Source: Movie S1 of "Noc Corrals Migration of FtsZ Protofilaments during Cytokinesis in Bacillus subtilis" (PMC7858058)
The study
The authors grow B. subtilis at steady state in a microfluidic channel array (LB medium, 37°C) and use time-lapse fluorescence microscopy to follow the cell division protein FtsZ in cells with and without Noc, a DNA- and membrane-binding protein thought to take part in nucleoid occlusion.

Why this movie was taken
It is the wild-type (noc intact) reference, strain DK5133, to be compared with a noc mutant. The strain also lacks epsH, to prevent biofilm in the device. Cytoplasmic mCherry (red) fills the cell bodies; a local drop in it along the cell axis was used to score division. mNeongreen-FtsZ (green, expressed alongside untagged FtsZ) reports FtsZ; green over red looks yellow. It is one overlay view with six horizontal rows of cells, apparently separate microchannels. The nucleoid is not labelled. 100 frames over 200 min, one every 2 min. No clock or scale bar is visible.

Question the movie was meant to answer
Where is FtsZ in growing wild-type cells, and how do its position and appearance change over time?

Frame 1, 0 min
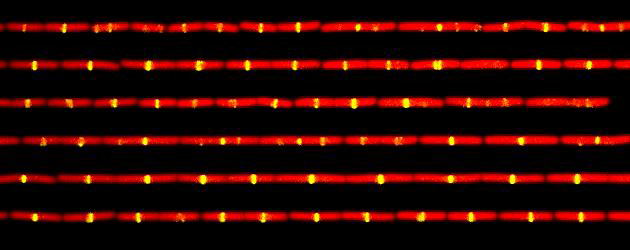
Each rod-shaped B. subtilis cell grows by lengthening and divides by building a septum across its middle. FtsZ, a tubulin-like GTPase, polymerizes under the membrane into short filaments. From other work, these treadmill around the cell, condense into a Z-ring and recruit the enzymes that make septal wall. The Min system discourages assembly near poles and new septa, and nucleoid occlusion, in which Noc is thought to act, discourages it over DNA. This wild-type movie sets the reference for what FtsZ does with Noc present; the nucleoid is unlabelled, so its position can only be inferred.

The cells lie end to end, separated by dips in mCherry that mark completed or nearly completed divisions. Most have gathered FtsZ into one compact band across the cell, usually near the middle, while cytoplasmic mCherry remains continuous through many of these sites, so those rings have formed before the cytoplasm is visibly split. Other cells hold FtsZ as loose speckles: in the close-up, the cell with a free end has scattered patches and a weak off-centre band, and a cell below it pairs a tight band with a fainter cluster. These are probably rings assembling or remnants dispersing; one frame cannot say which. The mixture shows that the cells are at different cycle stages.

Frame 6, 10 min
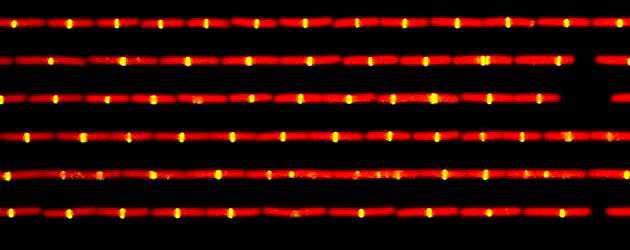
FtsZ is being recycled from one round of division to the next. In the row whose cells began speckled at the top, and in the fourth row, loose clusters have tightened within about 4 to 8 min into single compact bands near midcell, so those speckles were mostly rings being assembled. The free-end cell shows why its band looked off-centre: it was two daughters in the making, and by 2 to 4 min each half had its own band, with a shallow mCherry dip between.

The fifth row goes the other way, its single bright rings giving way to fainter central bands flanked by clusters. Probably FtsZ is leaving nearly finished septa and polymerizing at the daughters' midcells. Neighbours change nearly together, as expected of close relatives.

One cell in the second row keeps a doubled band throughout, so not all rings are single. Growth carries the rows along, and three chains have now separated, opening gaps.

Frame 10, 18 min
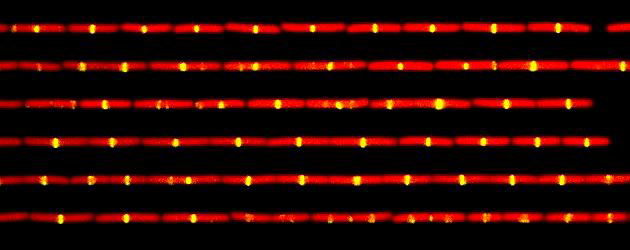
The sixth row now shows the handover of FtsZ that the fifth row suggested. Around 10 min most of its cells have single midcell rings; from 14 min neighbouring cells in the right half of the row lose them within 2 to 4 min, leaving a fading central spot flanked by a cluster on each side. In one cell that started earlier, scattered speckles resolve into two clusters. Probably FtsZ filaments disassemble at late septa and their subunits repolymerize at the daughters' future midcells, though release and reassembly overlap.

The fifth row, now mostly compact, spaced bands, completes that cycle. Condensation is quick: a diffuse band in the fourth row tightens within 2 to 4 min. Compact rings in the top row simply persist as cells elongate.

The doubled band in the second row did not last; it fused into one broad ring. The free-end cell beside it keeps its ring about three-quarters along its length, so even with Noc placement is not always central.

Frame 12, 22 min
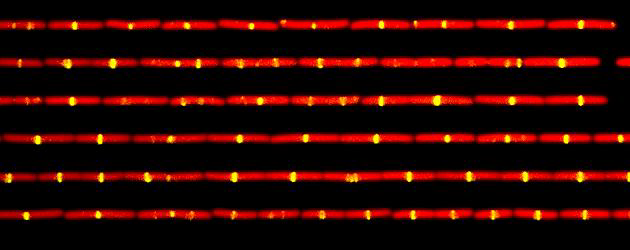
FtsZ is passing from finishing septa to the next division sites in more rows, now strongly in the second. Two neighbouring cells there lose their central band between flanking clusters, most clearly in the one left with just a pair of clusters at 22 min. In the next cell the ring has already shrunk to a spot by 20 min and only speckles remain at 22 min, so a shrunken ring can disperse within one 2-min frame. A third-row cell makes the same switch, while most sixth-row clusters in the right half have tightened into single bands, finishing that handover in about 4 to 8 min.

Not all FtsZ goes to midcell. A second-row cell builds a narrow band beside an established pole that carried no FtsZ above background until about 14 min. The band appears while the cell's own midcell ring is still intact, and by 20 min it rivals a midcell ring in signal, so it is new assembly at a pole rather than a leftover of an old septum. By 22 min the daughter at that end holds both this band and a fainter cluster nearer its middle. Smaller spots at top-row poles, including the free end, may be remnants or transient assemblies.

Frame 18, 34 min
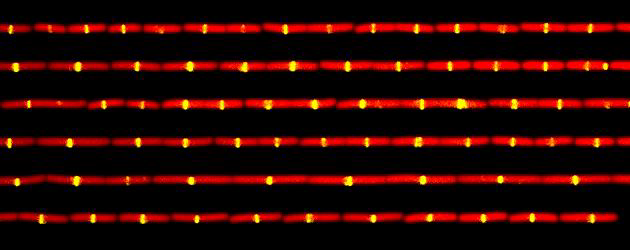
FtsZ hands over to daughter midcells in the top and fourth rows now, so the cycle recurs in each row at its own time. Fourth-row cells scatter their FtsZ into speckles around 24 min, carry paired clusters by 26 to 28 min, and mostly show one band per shorter cell by 34 min. In the followed cell the mCherry dip deepens between the clusters while they tighten, so septum completion overlaps assembly of the next rings. A long third-row cell shows the relay: at 30 min a central band still stands between two clusters; by 32 min it is gone and they have brightened. Probably filaments shed from the old ring feed the new ones, but without single-molecule tracking, fresh assembly fits too. Fifth-row rings mostly persist while cells elongate.

The pole-proximal second-row band lasts the whole interval with about the signal of a midcell ring, so it is not a brief flicker. It narrows toward a spot by 34 min, much as midcell rings do when they close, while the cluster at midcell stays loose and then strengthens. This could be an attempted polar division, but no minicell is resolved. In wild-type cells of this strain FtsZ at poles is normally transient because Min disassembles it (PMC7078482), so disassembly of the spot is equally possible.

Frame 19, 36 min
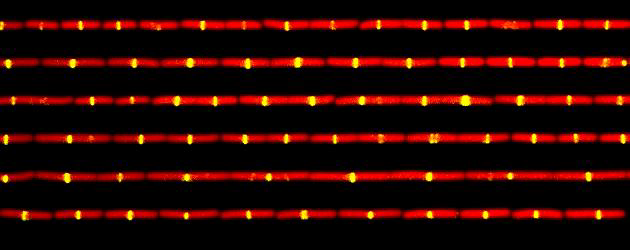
FtsZ handover is starting again in the fifth row, whose rings had mostly persisted as the cells lengthened. One long cell near the middle now has a weaker central band between two faint clusters, and a cell toward the right gains a faint cluster on one side of its band. The row's last handover was under way by 10 min, so the pattern returns after roughly 26 min, plausibly one cell cycle, though I have not traced a single lineage through it.

Elsewhere cells are at the assembly end. A third-row cell turns a weak cluster into a bright band, and a neighbouring fourth-row cell condenses loose filaments into a narrow ring, each within one frame. A second-row cluster tightens likewise.

Two other fourth-row bands loosen instead; whether they are dispersing or still unstable cannot be told yet. The pole-proximal second-row assembly remains as a small spot while its cell's midcell cluster stays loose, so midcell assembly does not require the spot to disappear first.

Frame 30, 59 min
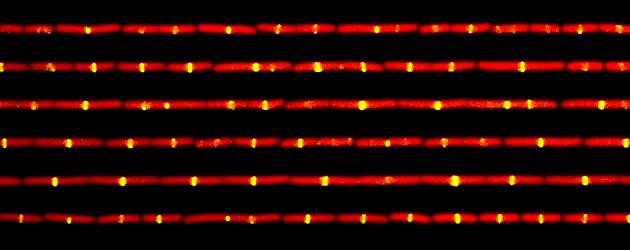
The FtsZ cycle now recurs in rows seen handing over earlier. Most sixth-row cells scatter their FtsZ around 44 min and carry compact rings in shorter cells by 55 to 59 min, roughly 28 min after the row's previous handover. The second row repeats from about 44 min and the top row, whose rings held as cells elongated, from about 48 min. This supports a period near 25 to 30 min, plausibly the cell cycle, though estimated from rows rather than lineages.

A second-row cell shows the order of events at division. Its ring has shrunk to a spot at 48 min, probably narrowing with the closing septum; by 51 min only weak speckles remain, although mCherry has dipped there by only about a tenth. A clear gap separates the daughters at 55 min, and by 59 min each has a loose midcell cluster. Most FtsZ therefore leaves before the division is visible in mCherry.

The fifth row hands over unevenly. In neighbouring cells the daughter on one side gains a strong ring first while its sister gets only faint speckles. In one of them the old ring lingers as a spot until about 55 min, and at 59 min the poorer sister still has just a loose, weak cluster. Probably the first site to assemble captures most of the available FtsZ.

The two loosened fourth-row bands were assembling, not dispersing: one tightens by 44 min, the other by about 51 min, so condensation can also be slow.

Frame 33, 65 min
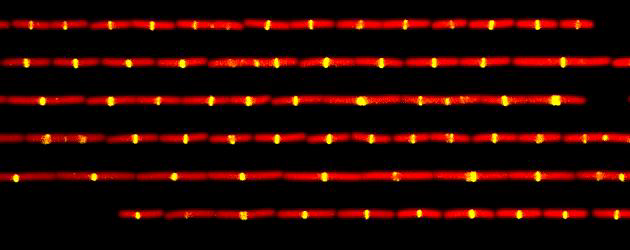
FtsZ is passing to new midcells across the top, third and fourth rows, and old rings shrink while new ones assemble. In the fourth-row cell followed at close range, a faint cluster appears beside the ring at 61 min; by 65 min it is a loose band and the ring is a compact central spot, although mCherry remains continuous. Probably the septum is closing and releasing FtsZ subunits that build the daughters' rings. Another cell in that row goes from one central band to three at 61 min, and to only the outer two by 63 min.

The two future daughters need not act together. In the third-row cell with a free end, the band nearer that end was already present at 59 min and brightens into a broad, apparently doubled ring; its counterpart appears only at 61 min, before the old ring between them vanishes.

The fourth row's previous handover began around 24 min and its earliest cells restarted by about 53 min, so the same lineages return after roughly 28 to 30 min there too. Most fifth-row rings simply persist.

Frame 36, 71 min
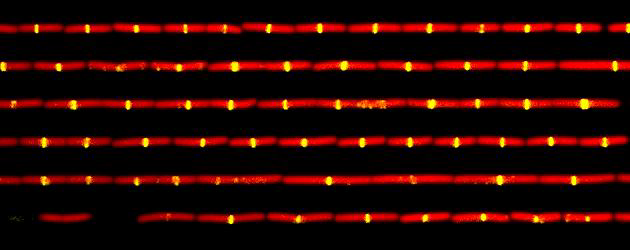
FtsZ handover now sweeps cell by cell through the fifth row, whose rings had persisted. One long cell starts at 67 min, its ring shrinking between faint speckles; its neighbour follows at 69 min and the next by 71 min, when the first two already show only paired outer bands. Probably each septum is closing and its FtsZ subunits are joining the daughters' rings. The row's previous handover began near 36 min, so it repeats after about 31 min; some sixth-row cells loosen again about 27 min after theirs.

Sister sites again differ in timing: in a long third-row cell, one daughter's ring is compact by 69 min while FtsZ on the other side is still a broad cloud of speckles. Near that row's free end, an mCherry dip now appears between two rings established earlier, after the old ring had gone.

Fourth-row cells finish assembly, one fusing two loose clusters into a single ring within 2 min. The sixth row's detached end cell shows no ring, but its movement between exposures may have displaced the FtsZ signal.

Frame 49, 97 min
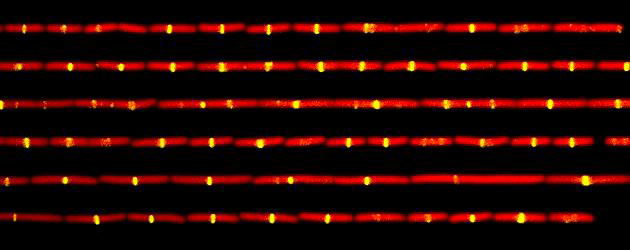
FtsZ passes from old septa to daughter midcells in five of the six rows, each at its own time. Second- and sixth-row cells scatter their FtsZ around 75 to 79 min, carry speckles or paired clusters, and mostly hold single compact bands by 89 to 97 min. Fourth-row cells follow from about 79 min, and by 97 min many are shorter, with one band or a loose cluster each. Third-row rings persist while cells elongate, then that row starts at 89 to 97 min. Measured start to start, the top and fourth rows return about 26 to 30 min after their last handover, in line with the earlier estimates.

One fifth-row cell falls out of this rhythm. It is the daughter left with little FtsZ when its mother's ring faded near 55 min; its sister has already handed on its own ring by 79 min. The poor daughter's band builds until about 69 min, then breaks up, and FtsZ returns only as thin bands at shifting sites, the last about a third of the way along by 97 min. The cell is now about twice its neighbours' length and still undivided. Probably too little FtsZ has condensed in one place to divide it, though the cause is not visible. The cell on its other side hands over at 75 to 83 min, and its new ring becomes intense and broad, then persists as rings elsewhere do.

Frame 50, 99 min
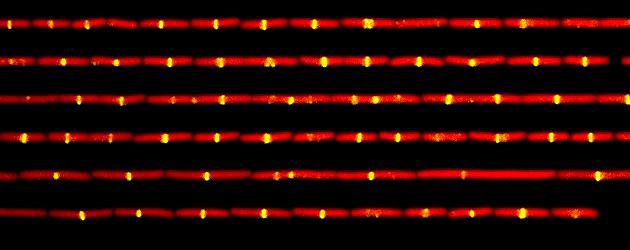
FtsZ handover reaches its switching point in the third row, where old rings collapse as the rings beside them strengthen. In two long cells, the bright central spot between two clusters at 97 min is only a faint trace at 99 min, while the outer clusters become compact bands, or one does and its partner stays weak. A third cell loses its middle spot altogether. Elsewhere in the row, an intense ring stays in place while faint speckles gather on both sides, so FtsZ starts collecting at the daughters' sites before the old ring visibly weakens. This fits subunits being shared between old and new polymers, though total FtsZ is not measured.

The fifth row may be starting too: one ring shrinks as a cluster on one side brightens. Top- and fourth-row cells meanwhile tighten loose filaments into bands within this frame, but a second-row band loosens into fragments, perhaps an unstable ring. The elongated fifth-row cell still has only its weak band and has not divided.

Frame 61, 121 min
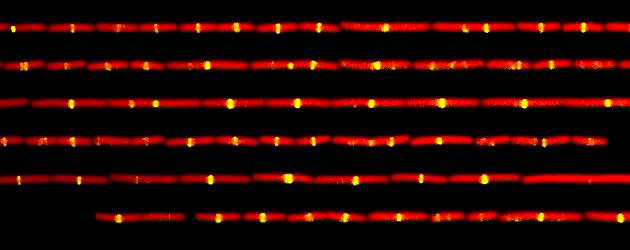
Cells can keep growing without FtsZ assembly strong enough to divide them: the long fifth-row cell lengthened by about a fifth between 99 and 109 min, close to the pace of its neighbours, while its weak off-centre band faded to a trace by 109 min and returned only as faint specks by 121 min. No mCherry dip formed. Probably too few filaments gathered to recruit the septal machinery, although low expression of the tagged FtsZ could also dim the band.

Its neighbours keep cycling, but they too share FtsZ unequally. Around 103 to 109 min one daughter has a bright ring while its sister holds a cloud of speckles that condenses only by about 117 min, and another pair ends with an intense ring beside a barely labelled sister. Third-row rings settle by about 107 min and persist as the cells lengthen, while second-, fourth- and sixth-row cells scatter their FtsZ again.

Assembly can miss midcell. In a fourth-row cell, a central cloud resolves into a tight ring about two-thirds along, and a satellite cluster beside it weakens by 109 min, perhaps as subunits join the larger structure. The cell then leaves view. The fragmented second-row band stays doubled for several minutes and is compact by about 109 min, so its loosening was temporary, not disassembly.

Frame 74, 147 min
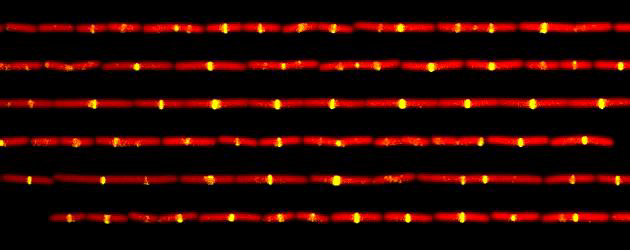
FtsZ completes another round of handover in the third row, then holds. Its long cells begin with single rings; from about 125 min these shrink beside new clusters, by 133 min several rings stand close together, and by 139 to 147 min most shorter cells carry one compact ring. That is about 28 min after the row's last switch. Second-row cells tighten their scattered FtsZ by 133 min, keep rings while lengthening, then loosen at both ends of the row by 147 min.

A fifth-row cell shows the turnover clearly: its band shrinks to a spot at 129 min, speckles replace it by 133 min, and two bands stand there by 139 min, as if septum closure had freed subunits for the daughters. Nearby, one daughter's ring is intense while its probable sister holds only a loose cloud.

A thin fifth-row band, in a daughter that had received little FtsZ from its mother's septum, strengthens by 139 min as the cell lengthens, so weak assembly can recover. A short fourth-row cell departs from the usual pattern: its midcell cloud fails to condense into one ring, and by 145 to 147 min it resolves into two separate clusters inside the same undivided cell. The elongated cell leaves view by 133 min, its fate unknown.

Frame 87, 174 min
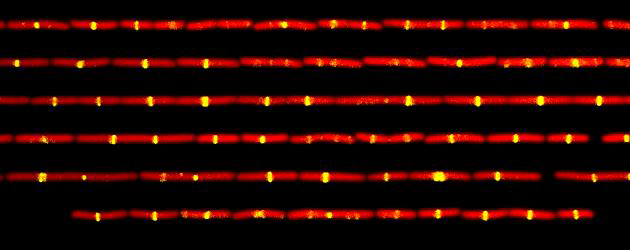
FtsZ handover repeats in every row, and sister cells that built their rings at different times now appear to stay out of step. In the fifth row, the daughter with the intense ring at 147 min starts passing it on by about 158 min: a cluster gathers on one side only, becomes a broad, very bright ring by 170 min as the old one disappears, and the other side tightens from loose speckles to a thin band by 174 min. Its probable sister, a cloud at 147 min, condensed a ring by about 158 min and still keeps it. Probably the first site to nucleate captures more of the released FtsZ, though total FtsZ is unmeasured. The fifth-row cell whose weak band recovered does divide, at about 160 min, after growing to about twice its neighbours' length.

The two clusters in the fourth-row cell strengthen into two bands that stand side by side through 174 min. The cell nearly doubles in length and mCherry stays level between them, so one compartment can keep two rings.

Third-row rings shrink beside new clusters from about 156 min and are mostly single and compact by 174 min, some 30 min after the last switch. Second-row cells settle by 162 min, then many scatter FtsZ again by 174 min.

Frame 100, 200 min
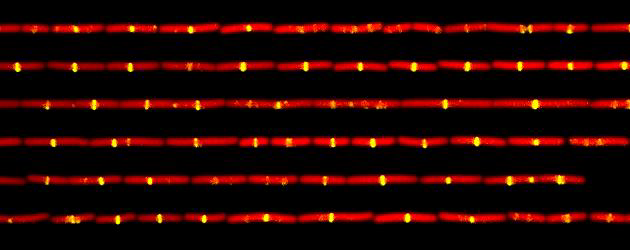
FtsZ completes its handover even where it had piled up most strongly: the very bright, broad fifth-row ring persists until 192 min, splits into two adjacent spots by 196 min, and by 200 min is one small spot between two bright bands. Its excess FtsZ did not block turnover, and both new sites gained bands, probably from released subunits.

The neighbouring free-end cell is lopsided: its ring shrinks by 182 min while a cluster grows on one side only. By 190 to 192 min an mCherry dip separates one daughter with a band from one with only a faint cluster, again consistent with sister sites competing unequally for FtsZ.

The fourth-row cell with two rings uses both. One shrinks to a spot and is gone by 184 min, the other by about 190 min, and mCherry dips follow at each site, so one long cell becomes three. The extra ring was therefore a delayed second division site, not a failed one.

Second-row cells tighten scattered FtsZ by about 186 min and mostly hold midcell rings to the end. Third-row rings begin switching around 186 to 192 min, roughly 30 min after their last round, and many top-row cells scatter FtsZ by 200 min. One sixth-row cloud stays loose while its neighbours condense. With Noc intact, FtsZ thus cycles repeatedly, usually through compact, near-midcell rings.

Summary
B. subtilis cells lengthen and divide repeatedly, and FtsZ is reused at each round. Loose FtsZ clusters condense near midcell into a compact ring, often within 2 to 8 min, sometimes more slowly. The ring persists as the cell elongates, then shrinks to a central spot, probably as the septum closes, while new clusters form at the daughters' midcells. Old and new assemblies overlap, so polymers or released subunits probably pass between them; the movie cannot track molecules.

The fifth row first switched between about 4 and 16 min, the sixth from 12 to 14 min, the second and third mostly by 26 min, and the top and fourth by 34 min. Followed from one ring's loss to the loss of its daughters' rings, the interval had a median of 30 min (middle half 25 to 34 min), matching a length-doubling time of about 31 to 35 min. Earlier work on this strain reported division every 39 ± 12 min (PMC7078482). Typically an mCherry dip of about 20% appeared only some 2 min after the last visible FtsZ had left the septum; in a second-row cell most FtsZ was gone by 51 min and a clear gap stood there at 55 min. At 200 min cells were still cycling, with no lasting shift in pattern.

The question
In growing wild-type cells, FtsZ is mostly in one compact band near midcell. It alternates with shorter phases of scattered speckles or paired clusters at the future midcells of the two daughters. Most cells show compact bands at 0 and 34 min. Handover is visible at 65 min in the third and fourth rows, at 121 min in the second and fourth, and at 200 min in the fifth, where a small spot lies between two bright bands.

The movie answers clearly where FtsZ is and how its appearance changes. It answers only partly why: the nucleoid is unlabelled, handover is inferred, and Noc's role needs the mutant for comparison.

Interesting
Sister sites can acquire FtsZ unequally, and this can delay division. About one pair in seven differed more than twofold in signal soon after handover, probably an underestimate because bright rings saturate. In the fifth row two poorly supplied daughters grew to about twice their neighbours' length: one, left short near 55 min, lost its band by about 111 min and was still undivided when it left view; the other recovered and divided near 160 min. Early nucleation may capture more subunits, and a ring may need a threshold amount of FtsZ, as proposed from a minD mutant (PMC7078482). I am confident of the link in these two cells, not the cause; measuring total FtsZ along lineages, or photoconvertible FtsZ, would test it.

One fourth-row cell kept two rings from about 147 to 182 min without dividing, then divided at both sites. A midcell cloud that split before it condensed may have founded both. It is one cell; nucleoid and membrane labels would show whether two gaps between nucleoids were open.

FtsZ sometimes assembled away from midcell despite Noc. The pole-proximal second-row band formed anew at an old pole from about 14 min, reached midcell-ring strength by 20 min and narrowed to a spot by 34 min. It may be an attempted polar division that Min failed to prevent early, or a structure Min was removing. I am sure of its position and new formation, unsure of its fate; membrane and nucleoid labels, plus Min mutants, would test it.

